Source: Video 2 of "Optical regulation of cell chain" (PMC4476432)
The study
The authors use 980 nm laser light from tapered optical fibre probes (FPs) to hold living Escherichia coli (DH5α) in a line in liquid suspension. One probe, FP 1, is used to hold a chain of cells; a second, FP 2, is used to manipulate a single chosen cell. They compare the films with calculated optical forces and torques.

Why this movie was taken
It concerns the end cell of a six-cell chain (E. coli 6), previously handled with FP 2, and the effect of switching off the laser in FP 2. FP 1 is run at 30 mW; FP 2 was run at 50 mW before being switched off. Single-panel optical microscope view with a CCD camera; no fluorescent marker, and colours report nothing. From the stated geometry (probe axes 50° apart), the horizontal probe at left should be FP 2 and the oblique one at lower right FP 1. Other cells float freely around. No clock or scale bar is visible in the supplied frames; frame interval not given. Cells are modelled as rods about 1.5 µm by 0.5 µm.

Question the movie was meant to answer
How do the position and orientation of the end cell, and the rest of the chain, behave when the light from FP 2 is switched off and FP 2 is moved?

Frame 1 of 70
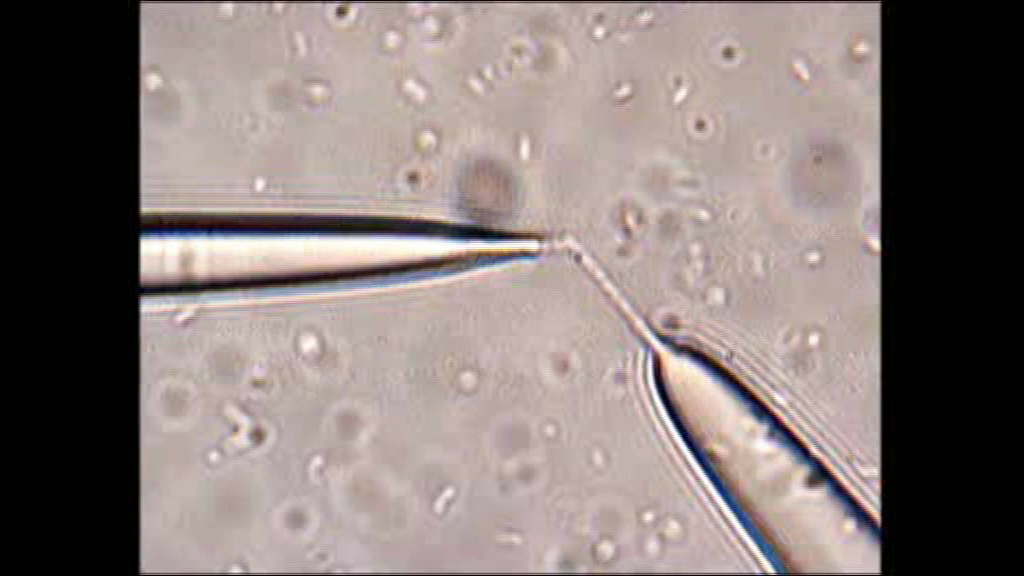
Living E. coli are being held in a line by light, with no sign that the cells themselves built the chain. Each rod's cytoplasm and envelope have a higher refractive index than the surrounding liquid, so light leaving FP 1 draws a cell toward its bright axis and turns the rod's long axis along it. In such optical chains each cell also guides and refocuses light to the next, so binding should weaken with distance and leave the sixth cell the most loosely held. Water and cells absorb little at 980 nm, which helps keep the bacteria alive.

Here the chain runs straight out from FP 1 along its axis, the rods apparently pole to pole, though their boundaries are not resolved. At the far end the line bends sharply, and the terminal part, probably E. coli 6, lies nearly along the axis of FP 2, right at its tip. That fits an end cell turned by FP 2's stronger output while FP 1 holds the others, but the infrared light is invisible, so this frame cannot show whether FP 2 is on. The free cells around lie at many angles and depths, as expected without trapping. Switching FP 2 off tests whether FP 1's relayed light alone can realign and retain the end cell, or whether it stays bent, sticks to FP 2 or drifts away.

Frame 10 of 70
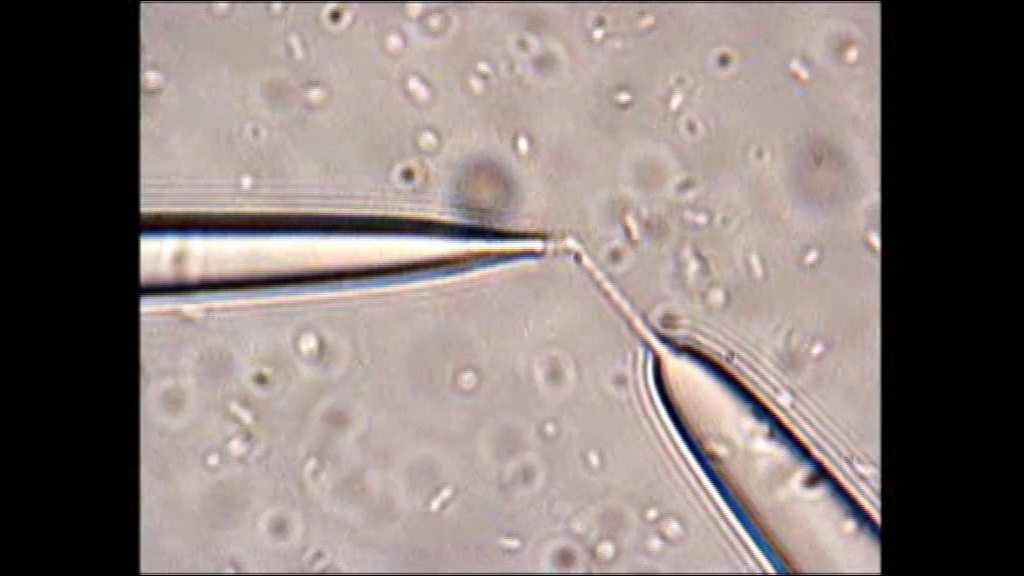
The chain is still held in its bent shape: its straight part stays on the axis of FP 1, and the terminal part, probably E. coli 6, still lies along FP 2, with no lasting change in the bend. FP 2 moves toward the cell by about a quarter of a cell length around frames 4 to 6, yet the straight part is not pushed out of line. The free cells serve as a control. Over the same interval several shift, tilt or change focus; in the small group below FP 2, for example, a dark, probably end-on or out-of-focus body shrinks and shifts from the far side of two rods toward the gap between them, as if one cell were rocking through focus. None makes a clear directed run, so thermal jostling and slow flow probably explain most of this motion.

Rods this small are easily turned by Brownian motion, so the steadiness of the chain implies a restoring force and torque on its members. For the end cell, the simplest reading is that FP 2 is still on and outcompetes the light relayed from FP 1. Adhesion to FP 2's tip would look the same, and a small approach cannot separate the two; a withdrawal could.

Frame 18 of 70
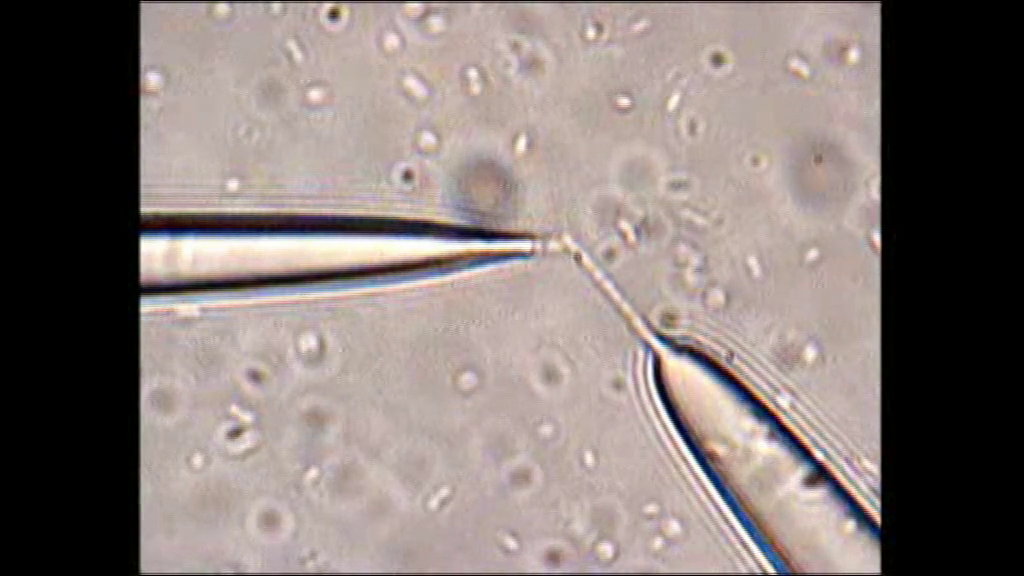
The end cell, probably E. coli 6, still makes the sharp bend out of the chain even though FP 2 has begun to back away. FP 2's tip jerks back along its own axis by about half a cell length around frames 14 to 15, then creeps further, leaving a narrow strip of liquid in front of it. The five-cell part stays straight on FP 1's axis, and the bend moves little compared with the tip. The chain is therefore not being towed by FP 2, which weakens the idea of firm adhesion to the glass, though poorly resolved cell ends leave some contact possible.

The end cell has not turned toward FP 1's axis, so FP 2's light is probably still on, its torque acting across the gap while light relayed from FP 1 helps keep the cell at the chain's end. Yet in the companion film S3 a single cell rides at FP 2's tip as the probe retreats, so FP 2 can carry a cell away. Here its pull must be weaker than the chain's hold, and it may already have been reduced.

Among the free cells, the dark body in the group below FP 2 is larger again and now lies on the other side of its neighbours, consistent with tumbling or drifting through focus.

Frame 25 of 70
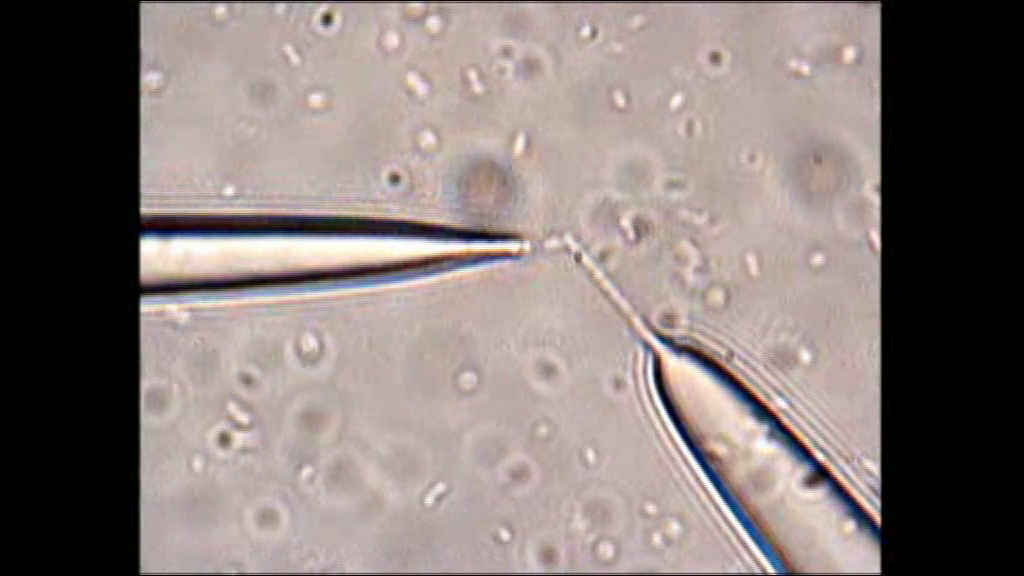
The end cell, probably E. coli 6, keeps its sharp bend as FP 2 retreats by a further half cell length or slightly more, and clear liquid, about three quarters of a cell length wide, now separates the cell from the tip. The cell does not follow the glass and the rest of the chain stays straight on FP 1's axis, so firm adhesion to FP 2 becomes much less likely.

Something must still resist the aligning torque of FP 1's relayed light. FP 2 is probably still on, since its output can act across a short liquid gap, though it should weaken as the beam spreads. Contact with the fifth cell could also slow any turn, and the film cannot show when the laser is switched off.

A free cell above the chain has gone from a compact dot to a visible rod, probably by tumbling, while the chain members hold their orientation.

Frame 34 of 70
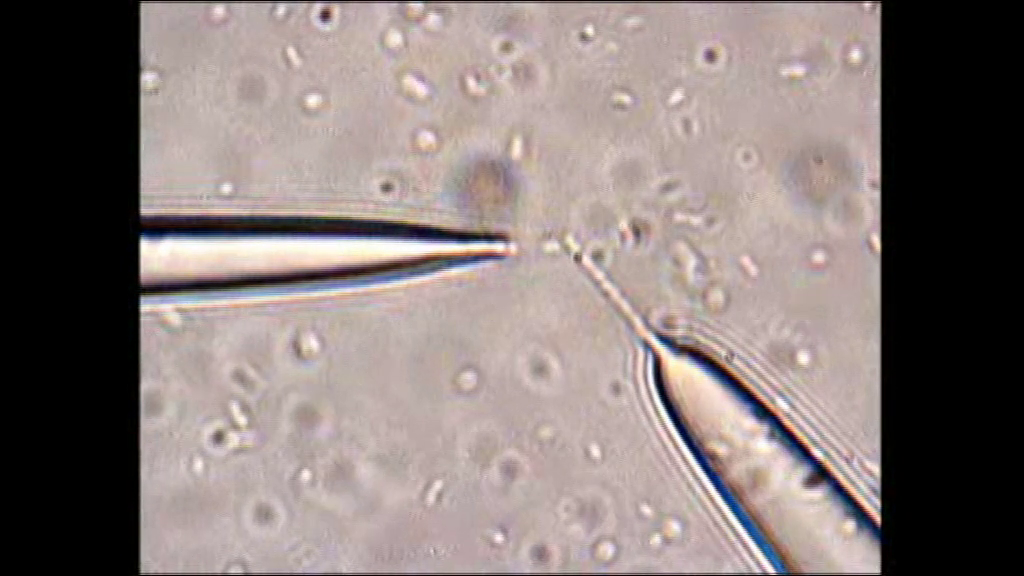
The end cell, probably E. coli 6, stays bent at the end of the chain while FP 2 keeps backing away, so it is held without support from the glass. The tip withdraws by about four fifths of a cell length, mostly late in the interval, leaving a gap of about one and a half cell lengths. The cell does not follow: it keeps within about twenty degrees of FP 2's axis, its near pole set against the outer end of the fifth cell. The other five stay straight on FP 1's axis, which further weakens the adhesion idea.

The simplest explanation remains that FP 2 is still on, its spreading beam keeping the cell along its axis. Light leaving each fibre can also push cells forward, so FP 2's push may now help press the cell against the chain, opposing FP 1's outward push. Contact between the two cells could contribute, but FP 1's light should realign so small a rod once FP 2 is off, and no such turn has begun. Free rods nearby continue to tilt and drift slightly, so the liquid itself does not prevent turning.

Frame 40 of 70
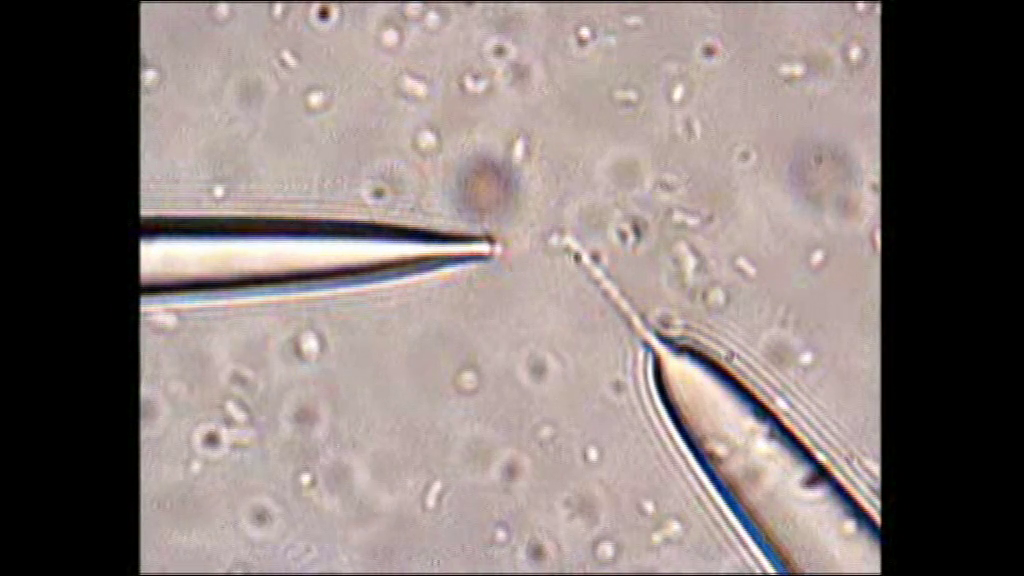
The end cell, probably E. coli 6, has begun to yield, although it still sits at the bend and has not joined the chain's axis. Between frames 38 and 39 it changes abruptly: its visible length drops by about a third, to a compact body, and it shifts by a fifth of a cell length toward FP 1's axis, a state it keeps at frame 40. A tilt out of the focal plane would best explain so sudden a shortening, though partial overlap with the fifth cell could look similar.

FP 2 withdraws by about three quarters of a cell length, mostly around frames 36 to 37, then nearly stops, leaving a gap of about two and a half cell lengths, the widest so far. The cell moves away from the retreating glass, so FP 2 is not pulling it by contact. FP 2's torque has probably weakened, either because its beam spreads over this gap or because the laser has just been switched off; the frames cannot separate these. The other five cells keep their line, so FP 1's trap does not depend on the end cell's orientation.

A dark, out-of-focus free body has drifted up beside the chain's outer half, without joining the line.

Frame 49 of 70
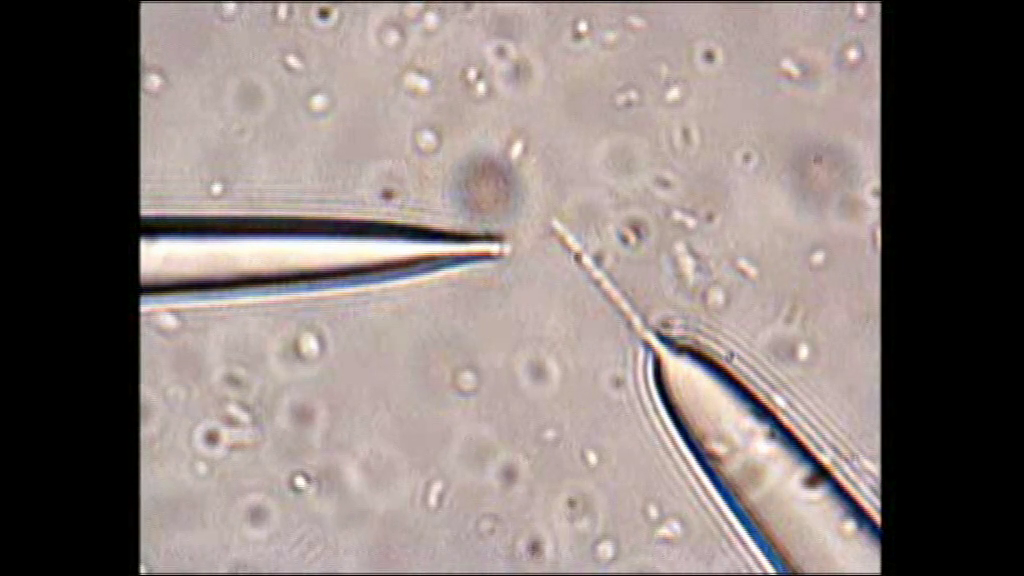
E. coli 6 has now turned out of its bend and onto FP 1's axis, so the chain runs straight to its sixth cell. The cell stays compact, probably tilted out of the focal plane, until about frame 43; from frame 44 it is seen at full length again, leaning off the chain, and by frame 47 it is nearly in line, lengthening the straight part by about one cell. The fifth cell stays within about ten degrees of the axis throughout. The shortening seen by frame 40 was therefore the start of a turn, rather than a slide along the fifth cell.

FP 2 moves back toward the chain by about half a cell length, mostly between frames 42 and 44, then stops. If its laser were on, this approach should strengthen its hold, yet the cell turns away, which favours switch-off. Beam spreading is not excluded: the first change came when the gap was widest, and a cell already turning might not be recaptured. In the companion film S1 an end rod also rejoins its chain while another cell still rides on the distant FP 2, so distance alone may suffice, though that film does not show the laser's state either.

FP 1's light, relayed through the other five cells, probably supplies the torque that aligns the rod and the sideways pull that keeps it there. Brownian turning alone is unlikely to stop on this axis; the free rods nearby show no common alignment.

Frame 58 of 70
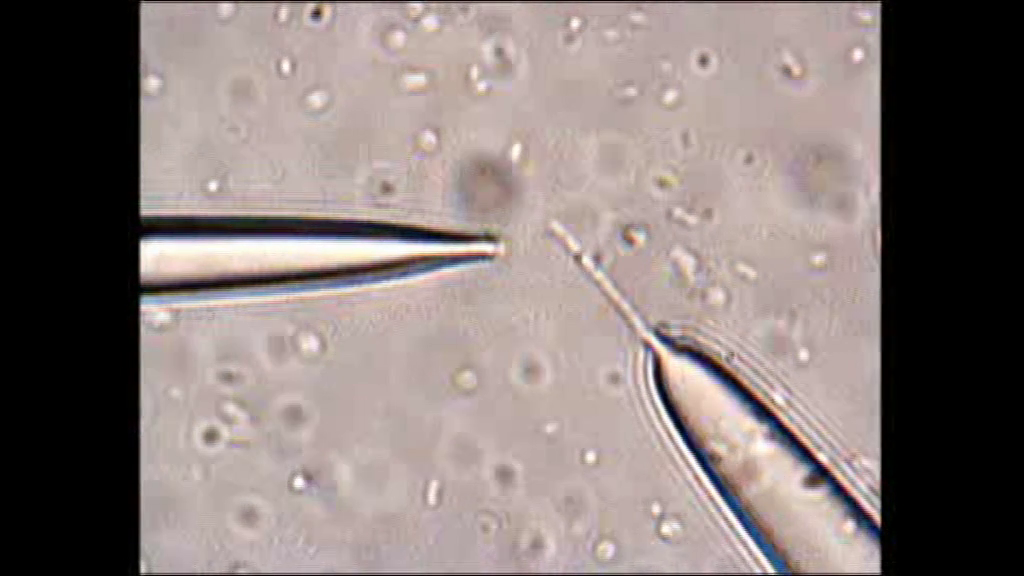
The six-cell chain stays straight, with E. coli 6 still at its far end on FP 1's axis, so the turn seen earlier has ended in a stable orientation rather than a passing one. The cell neither swings back toward FP 2 nor drifts out of line. FP 2 stays nearly still, then edges back by about a third of a cell length over the last few frames, and no cell follows it. This fits FP 2's light being off, although the beam itself cannot be seen.

Meanwhile, free rods keep changing angle and focus; one above FP 2, for instance, swings to a steeper tilt. Brownian torques therefore remain active in this liquid, and FP 1's relayed light is probably correcting small deviations of the end cell as they arise. Weak pole-to-pole adhesion to the fifth cell could help retain it, and these frames cannot exclude that while FP 1 stays on.

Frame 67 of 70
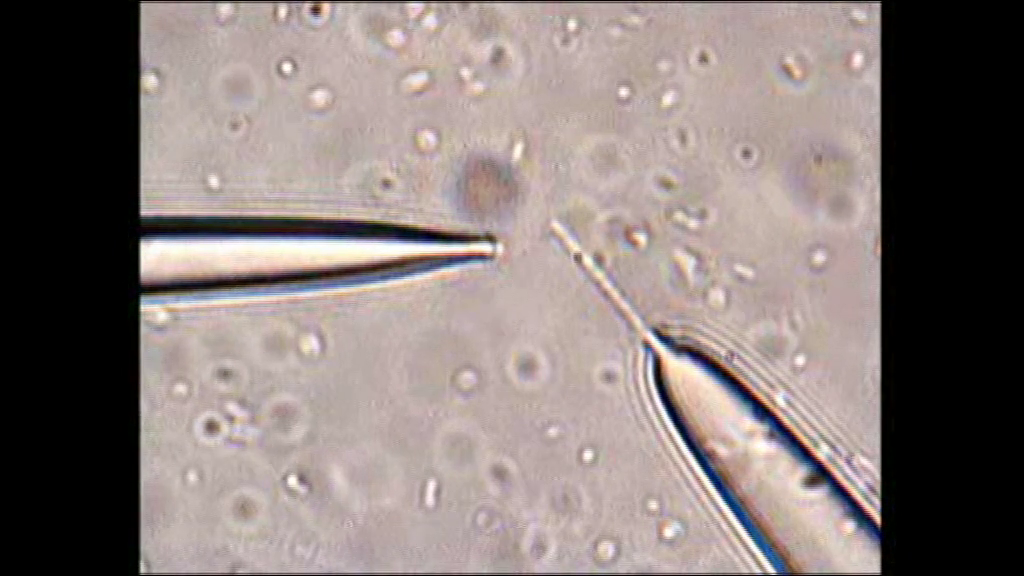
The six-cell chain has not visibly changed: E. coli 6 remains at its far end on FP 1's axis, in line with the other five. FP 2 shifts by only about a quarter of a cell length and ends nearly three cell lengths from the end cell, which shows no drift or turn toward it. The straight chain thus looks like the stable state once FP 2's light is off, as it most likely is.

Free cells still reorient: a rod above FP 2 shortens to a compact dot, probably turning end-on, while a small cell below FP 2 goes from a dot to a short tilted rod. Brownian turning therefore continues around a chain whose members keep their alignment, fitting a continuing optical torque from FP 1, relayed as far as the sixth cell. Some pole-to-pole adhesion could still help; switching FP 1 off and watching whether the chain disperses would test that.

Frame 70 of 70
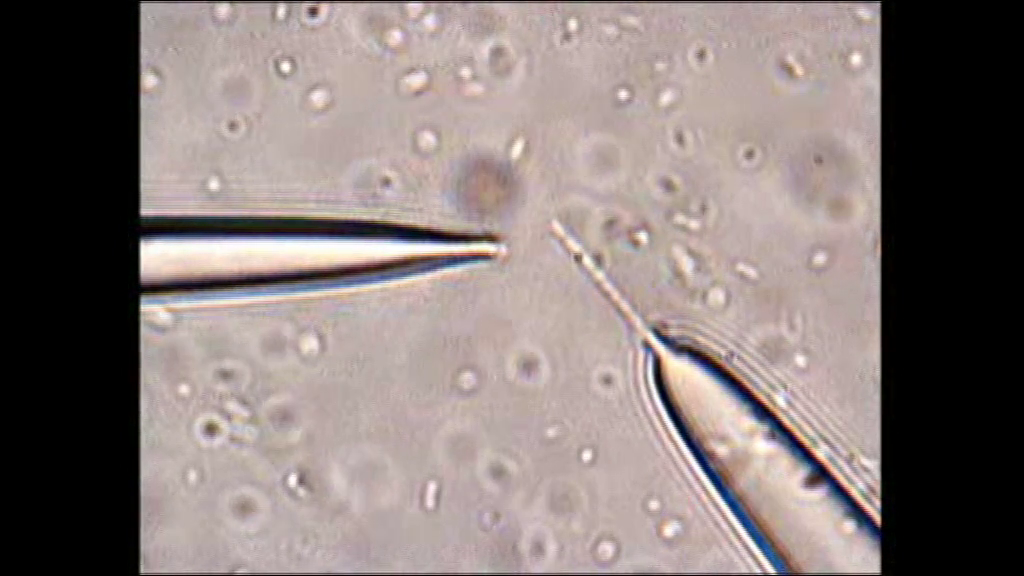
The six-cell chain has not visibly changed: E. coli 6 stays at the far end on FP 1's axis, in line with the other five cells, and FP 2 remains nearly three cell lengths away. The free cells also change little over these few frames, so this short interval alone adds only weak evidence for active holding.

Over the whole film, the end cell stayed bent while FP 2 withdrew by about three cell lengths, tilted abruptly at frame 39 when the gap was near its widest, then turned onto the chain axis between frames 44 and 47 and kept that orientation while free rods went on tilting. This fits an end cell whose orientation is set by competing optical torques: once FP 2's light no longer dominates, most likely because it was switched off by about frame 39, the light relayed from FP 1 realigns and retains it. The other five cells kept their line throughout. The switch-off itself is never visible, so its timing is a guess, and pole-to-pole adhesion remains untested because the chain never disperses.

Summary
Light leaving FP 1 draws *E. coli* rods onto its axis and aligns them because their cytoplasm and envelope refract light more than the liquid does. Each cell probably relays light to the next. At frame 1 five cells lay straight on this axis, while the end cell, probably E. coli 6, was bent along FP 2's axis at its tip. FP 2 backed away from frame 14, yet the cell stayed bent without following the glass, with a gap of about one and a half cell lengths by frame 34 and two and a half by frame 40. FP 2's light therefore probably still held it at first. The cell shortened abruptly between frames 38 and 39, probably tilting out of the focal plane, stayed compact to frame 43, and swung into line by about frame 47. It stayed there through frame 70 while free rods kept tilting, and the other five cells kept their line throughout. This fits competing optical torques, with FP 1 winning once FP 2's light no longer dominates.

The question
When FP 2 is withdrawn and, by the authors' account, switched off, E. coli 6 turns out of its bend and joins the chain axis as the sixth cell, neither following FP 2 nor drifting away. The other five cells hold their position and orientation to within about ten degrees. The movie shows this behaviour clearly: bent in frames 1 to 38, tilting at 39, straight from about 47 to 70. It only partly answers the causal question, because the infrared beam and the switch-off cannot be seen. The cell completed its turn as FP 2 came back by half a cell length, which favours switch-off, but it first gave way when the gap was widest, so beam spreading could have contributed. In companion film S3 a cell rides at FP 2's tip as the probe retreats, so the failure to follow here suggests a weaker pull from FP 2, a firmer hold by the chain, or both. Cell boundaries are barely resolved, so the count of six relies on the background.

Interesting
1. The junction between the fifth and sixth cells behaves like a hinge: the end cell turns by tens of degrees, apparently passing out of the focal plane, while the fifth stays within about ten degrees of the axis. Their envelopes are probably not rigidly bonded (moderate confidence), though flexible adhesion is possible. Switching FP 1 off and watching for dispersal, also in adhesin mutants, would test this.

2. No free cell makes a clear directed run; they mostly tilt and drift slowly, with a slight net drift in the direction of FP 2's withdrawal that is mostly over by about frame 37. They may be poorly swimming, which would make them easier to trap (low to moderate confidence, since the frame interval is unknown). Timed tracking, flagellar staining and a motile strain for comparison would test it.

3. A dark, out-of-focus free body moves about one cell length toward the chain's flank by frame 37, then stays beside it to the end without joining the line. It could be drawn by stray light, or simply carried by drift at another depth (low confidence, as other free cells drift as far). Repeating the film with FP 1 off, with tracking in depth, would distinguish these.

